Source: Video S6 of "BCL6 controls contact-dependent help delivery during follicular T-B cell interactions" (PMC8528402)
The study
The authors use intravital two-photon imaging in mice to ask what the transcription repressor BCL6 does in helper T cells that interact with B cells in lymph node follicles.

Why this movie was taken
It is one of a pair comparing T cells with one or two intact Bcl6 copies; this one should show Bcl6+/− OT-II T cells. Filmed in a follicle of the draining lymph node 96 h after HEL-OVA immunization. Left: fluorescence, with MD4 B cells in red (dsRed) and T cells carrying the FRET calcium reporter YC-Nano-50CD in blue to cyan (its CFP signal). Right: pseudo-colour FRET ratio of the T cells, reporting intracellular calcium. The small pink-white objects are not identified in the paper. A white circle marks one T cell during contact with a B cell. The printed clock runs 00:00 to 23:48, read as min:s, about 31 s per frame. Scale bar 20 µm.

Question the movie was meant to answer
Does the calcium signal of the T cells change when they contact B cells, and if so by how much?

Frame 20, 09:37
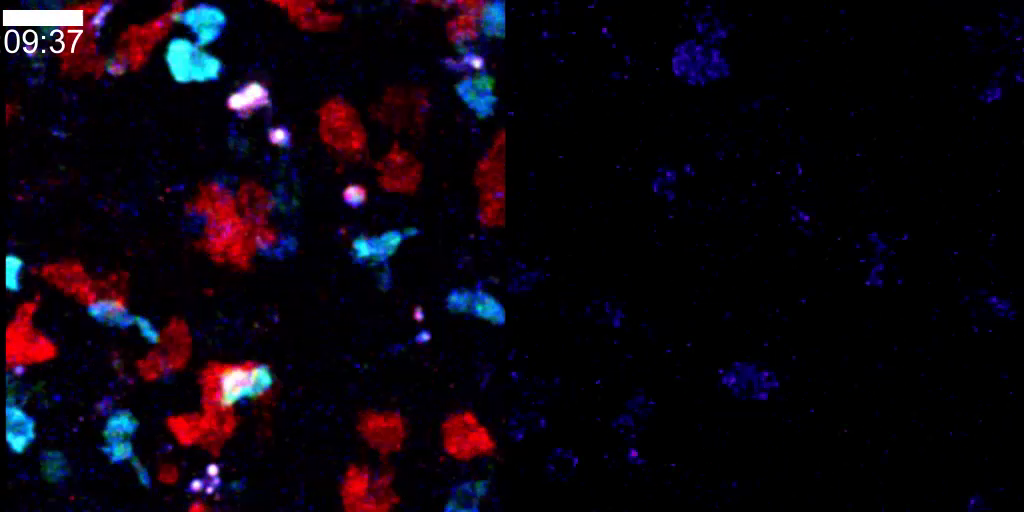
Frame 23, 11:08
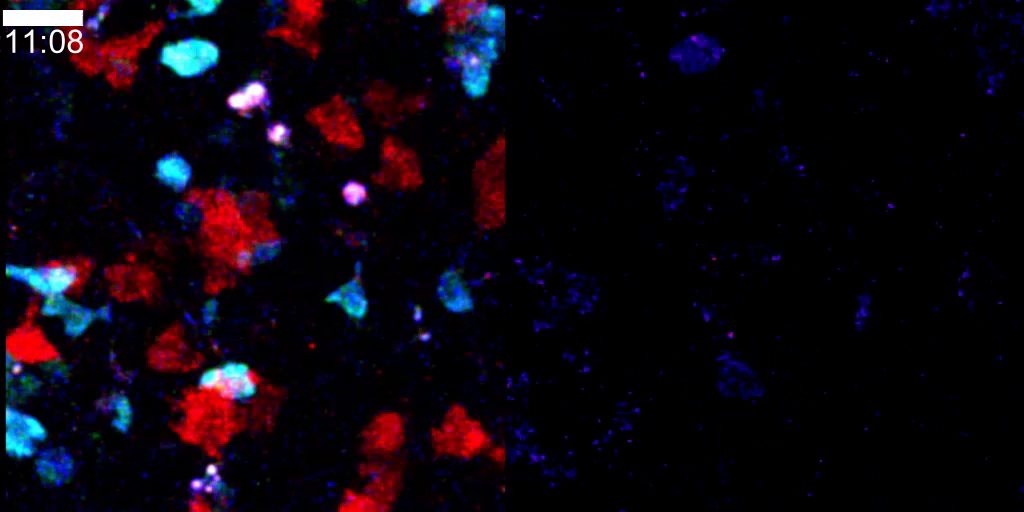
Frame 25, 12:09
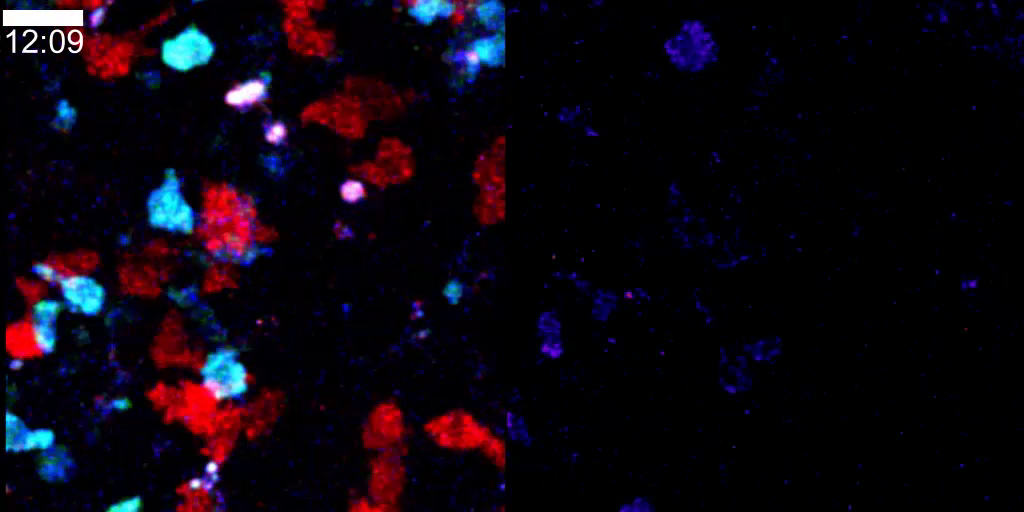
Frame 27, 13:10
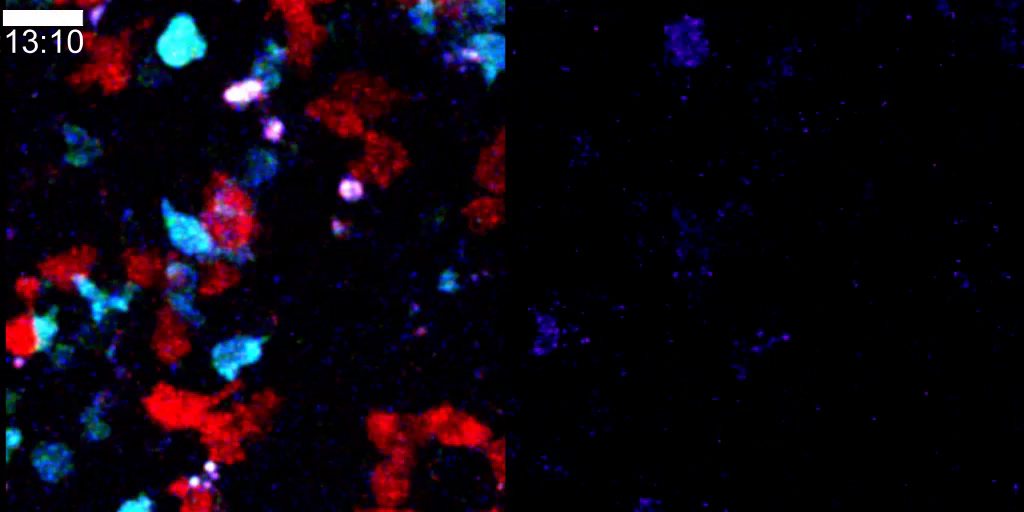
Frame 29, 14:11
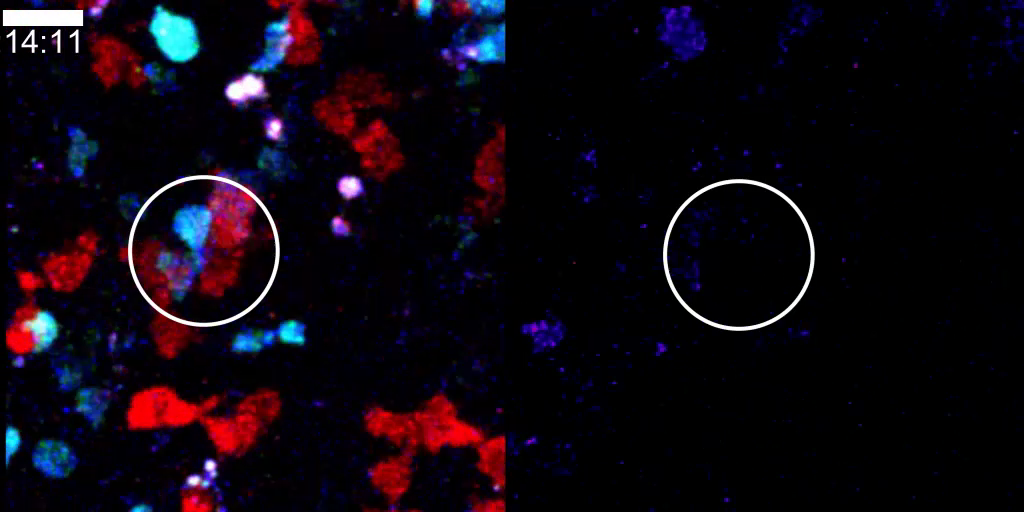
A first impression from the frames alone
Small calcium rises coincide with changes of contact geometry rather than with steady holding. Seen: the rises at 09:37 (re-spreading over the B cell), about 12:09 to 12:39 (spreading along a new B cell's flank), 16:12 (body wedged between two B cells) and 20:15 (polarised sliding along a flank) each accompany a reshaping of the contact. Long intervals of unchanged attachment, and the wide draping at 17:43, show no rise. Established: mechanosensitive channels and force on the TCR can raise T cell calcium in other settings. Inference: each new patch of membrane contact, or mechanical loading of the T cell, may trigger one short pulse, so signalling would count contact renewals rather than contact time. More cell volume in focus during spreading is an alternative.

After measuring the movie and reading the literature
T-cell calcium pulses do not track reshaping
Three helper T cells touching B cells give real, small calcium rises, but only one of the four listed rises falls among its cell's stronger shape changes, and one cell kept a raised signal for about four minutes on the same B cell; a weaker link to newly gained contact area cannot be settled from so few events.

Do helper T cells signal when they renew a contact rather than while they hold one? The first reader paired four small calcium rises with visible reshaping. The tests that would settle the cause, raw ratios, 3-D contact area and perturbation of MHC II or Piezo1, cannot be run here. What can be measured mostly goes against the pairing.

The rises are real, four of four. The ratio panel runs one frame ahead of the fluorescence panel in 40 of 46 testable frames. With that corrected, the long-bound cell goes from 5 to 19 index units at 09:37 and the circled cell from 4 to 8 at 16:12 and 4 to 13 at 20:15. At the two largest, donor light falls as acceptor light rises, and other T cells stay flat.

Shape does not predict them. Only one of the four falls in the top quarter of its cell's shape-change steps; the circled cell's two pulses rank 21st and 24th of 25. Across 79 steps in eight tracks the correlation is 0.07, though a weak link (rho 0.2) would often be missed.

Holding is not always silent. In one of three cells, the one on the bright B cell, the ratio stays raised for nine frames, about four minutes, on one B cell. That contact pivots rather than freezing, and its red-overlapped pixels read higher, so some optical help from the B cell is possible. The reader also missed the long-bound cell's largest rise, at first contact.

The strongest evidence for the reader is newly gained contact. The long-bound cell's two rises are its two largest gains, and the reader's four events are enriched for gain in five of nine analysis settings. But the events were hand-picked, and a mask using the acceptor channel grows when calcium rises. In the circled cell none of the six largest gains gives a pulse, and the four largest rises in Video S5 show no enrichment in any setting. Shape change one frame before a rise correlates in Video S5 (0.54) and in the sampler (0.67), but not in the other two cells. I therefore leave contact gain as a 10% possibility and force as untested.

The simplest account for these cells is familiar contact-associated signalling: an onset transient, sporadic pulses and a plateau. Intermittent calcium in lymph-node T cells is published (PMC5747518), and in vitro work links stable flattened contact to sustained calcium (PMC4549951). The source paper reduces each contact to one average or integral, and its Figure 3A stills fall between the circled cell's two pulses, a small caution about reading that cell as uniformly quiet.

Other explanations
1. New contact area triggers a pulse. For: listed above, plus change in red overlap rho 0.49 p 0.014 in the circled cell. Against: 0 of 6 largest gains in the circled cell; f41 has no overlap change (0.16 to 0.16); sampler plateau; S5 null; pooled overlap correlation negative (-0.33, p about 0.005). The enrichment rests on reader-chosen events, and a min(G,B) mask grows when YFP rises (circled area 1361 to 1684 at f41; CFP-only 1527 to 1592), so part is built in; with CFP-only masks the four-event p is 0.26, 0.105, 0.028. About 12%.
2. Mechanical loading or Piezo1. Needed tests (force readout, Piezo1 block) cannot be run. Strong deformations at f26-29 (long) and f36 (circled) show no rise. About 2%.
3. dsRed bleed into YFP. Against: red-only saturated pixels show green 1-2, index about 0.2 (background thresholding weakens this test); f21-23 overlap stays high while ratio falls; f41 rises in non-red pixels (11.1). For: in the sampler, red-overlapped pixels read 15-21 against 2-11 elsewhere at f27-33. All rises: about 3%; part of the sampler plateau: perhaps 25%.
4. Focus, cell volume or frame-wide display change. Against: CFP and YFP move oppositely at f20 and f41; other cells flat. About 2%.
5. Spontaneous antigen-independent transients: not excluded for f33 or f41; compatible with the best explanation.

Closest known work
Nearest paper opened: PMC5747518 (passages): two-photon Salsa6f, brief and sustained T-cell transients in lymph nodes and microchannels, calcium peaks preceding pauses, many persisting under MHC block. Same: intermittent pulses in vivo. Differs: no cognate B cells; velocity, not contact geometry.
PMC8528402 (source, opened): same cells, contact-averaged calcium only.
PMC4549951 (passages): OT-II T cells on dendritic cells in vitro; round-flattened cells have strong sustained calcium, mobile elongated ones limited. Opposite to the reader's claim.
PMC5747524 (passages): perfusion and Yoda1 raise T-cell calcium in vitro; makes a mechanical route possible only.
PMC8904069 (search result only): fluid shear and Piezo1.
Liu et al. 2015 (cited in the source for entanglement and calcium) and Shulman et al. 2014 did not come up and were not read. Left as new: nothing established.

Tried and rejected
Uncorrected panel timing (one-frame lead). Pooled ratio level versus shape in contact, rho 0.57, fell within tracks to 0.17, p about 0.15: between-cell difference. A check's S5 tracks used a wrong one-frame lag and are not used as evidence; S5 was redone at zero lag. Positive controls: change in ratio versus change in G/B recovered, rho 0.67; planted pulse-shape coupling with noise SD 2 recovered at rho 0.67. Within-track CFP level is negative (-0.60) and red-overlap change negative (-0.33), a check. About 28 correlations in a check without correction, so its p values near 0.01-0.05 are weak in either direction. Could not be run: raw-channel ratios, 3-D contact area, MHC II-deficient B cells, Piezo1 block. Limits: 8-bit display data, CFP partly saturated, 2-D overlap, merged neighbours at f35-38.

